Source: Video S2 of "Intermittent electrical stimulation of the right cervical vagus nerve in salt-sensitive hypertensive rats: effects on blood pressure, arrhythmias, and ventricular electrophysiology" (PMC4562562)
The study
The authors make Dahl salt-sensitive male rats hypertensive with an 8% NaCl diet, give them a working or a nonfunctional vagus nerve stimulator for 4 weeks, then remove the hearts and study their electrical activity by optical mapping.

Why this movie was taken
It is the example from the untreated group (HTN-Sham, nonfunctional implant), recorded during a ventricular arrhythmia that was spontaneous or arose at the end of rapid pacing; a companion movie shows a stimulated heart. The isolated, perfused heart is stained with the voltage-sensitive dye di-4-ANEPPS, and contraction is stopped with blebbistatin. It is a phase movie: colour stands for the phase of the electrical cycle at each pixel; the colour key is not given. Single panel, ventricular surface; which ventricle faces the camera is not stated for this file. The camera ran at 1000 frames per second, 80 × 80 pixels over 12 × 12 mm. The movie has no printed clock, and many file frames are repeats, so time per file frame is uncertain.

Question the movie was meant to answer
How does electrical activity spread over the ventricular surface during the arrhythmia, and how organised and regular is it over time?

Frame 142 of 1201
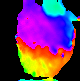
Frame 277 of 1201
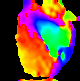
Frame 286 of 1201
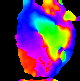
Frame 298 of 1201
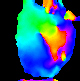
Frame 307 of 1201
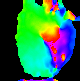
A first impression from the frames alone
The basal flank keeps a nearly unbroken clock through both suspected re-entry episodes. The contact-sheet frames are about 34 apart, so every second one acts as a strobe. At 103, 172, 241, 309, 378, 446, 515, 583 and 652 the basal flank is in nearly the same phase, with only slow forward drift, as a cycle of about 66-68 file frames would give. It is also close to schedule through the breakup: 686 to 755 and 721 to 789 each give about one cycle plus a small advance. Later drift is faster. The wedge meanwhile blocks, fires early and breaks waves. If neither suspected circuit visibly resets the flank, the turns may be bystanders. A steadier driver, possibly unseen and on the flank side, would then pace this tissue (inference). The notes call the flank steadier but do not use this timing to test whether re-entry drives the rhythm.

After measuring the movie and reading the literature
Half the fibrillating heart keeps steady time
In one fibrillating rat heart, the left half of the view beat about every 65 movie frames, with no detectable change of timing at the four beats around two episodes of brief circling waves, while a neighbouring patch ran faster and paused; what paces either part cannot be told from the movie.

What causes the steady rhythm is untested: there is no raw voltage, no view of the other side or the wall, and no intervention. What can be said is about timing in one recording.

The observation holds. Four of four flank intervals around the two suspected re-entry episodes (66, 66, 63, 68 file frames) lie within the spread of the others; all 17 average 64.6 +/- 2.9. The same measurement finds 42-110 in the wedge and its tip. A 6-frame shift would have stood out; a 3-frame shift might not. The result survives other phase levels, with more scatter at late ones.

It needs narrowing. The left apex is as regular, so this is a left-domain property. The flank was disordered before about frame 93. The first episode did disturb the border: 92% of pixels nearest the line shifted by more than 6 frames at beat 357, against 13% farther in; the second episode left both nearly untouched. A processing seam at frame 601 lies outside both episodes.

The interpretation is partly supported. Right-hand tissue twice ran ahead, its lead growing to 40 and 30 frames. One drift ended in an extra right-hand beat and one in a right-hand pause. At the single full slip the flank showed no pause, and flank intervals did not rise with right-side intervals in any of three regions. No linked singularity outlasted about one cycle, fewer turns than a rat VF study counts as significant. I prefer two loosely locked domains at about 50%.

Several measurements oppose this. The right margin fires first at 10 of 17 flank beats and the flank at only 4. At frames 334-343 the front leaving the wedge joins the flank, so that turn may have delivered beat 357. A circuit containing the flank would also leave its interval unchanged, so no reset does not prove a bystander. The paper's conduction velocity allows near-simultaneous flank activation without a hidden source. A driver on the flank side is not shown.

The paper plots frequency domains and a snapshot like frame 298 but no beat timing that I found. Its domain map, if of this heart, places most of the flank in the fast region, unlike this movie. Different rates across a block line are known in rat ventricles. The companion VT movie cannot test the contrast.

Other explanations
1. The circuit includes the flank and one turn takes about one flank interval (about 30%). For: front continuous into the flank at 334-343; border pixels shift by -8 and +10 frames; a one-cycle turn would leave the interval unchanged, so absence of reset alone cannot show that turns are bystanders. Against: flank timing is the same before and after; in episode 2 the front stalls at 778-799 while flank and upper right start together at 799-801. So 1 of 2 episodes looks compatible with it.

2. The right domain drives the left with growing delay and a dropped beat (about 15%). For: right is faster and leads at 10 of 17 beats. Against: no flank pause at the one slip; intervals not positively related. One slip cannot exclude it.

3. Phase processing alone (about 5%). For: smooth phase can hide amplitude changes or missed beats; the seam is a processing artefact. Against: same processing shows 42-110 in the wedge.

4. A driver on the basal flank, as the first reader suggested: not shown. The flank leads the right margin by more than 3 frames at only 4 of 17 beats, and the apex is as regular. It is a possible location within the best reading, not a separate share.

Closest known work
Nearest: PMC6456660 (opened, passages). Langendorff rat hearts with different left and right rates across an optically mapped line of conduction block. Same: two rates across a line in rat ventricle. Differs: VT with about 2:1 block; here a small rate difference with lag drift in VF. What is left as new: the beat-by-beat drift and absence of a detectable flank shift at two surface turns, in one recording.
PMC7983010 (opened, passages): rat VF spectrum from organised to disorganised, with short-lived rotational activity; no timing-reset test found in the passages read.
PMC7069398 (opened, passages): rat VF; singularities under 2 rotations counted as non-significant. No turn linked here reaches 2.
PMC6215772 (opened, passages): review of DF and phase mapping and limits.
PMC13705599 (abstract only): phase defects at block lines give false rotor detections.

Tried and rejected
Flank uniquely steady: rejected (apex CV 0.031). Fixed wedge-to-flank delay: rejected (lag varies by tens of frames). Flank interval following right-side interval: not found in 3 of 3 regions. Dropped-beat pause: not seen, n=1. Phase-response to lag: none found (rho 0.06-0.14), so coupling itself is unproven. Duplicate frames: none consecutively among kept frames; frames not kept were not checked. Seam: outside both episodes.

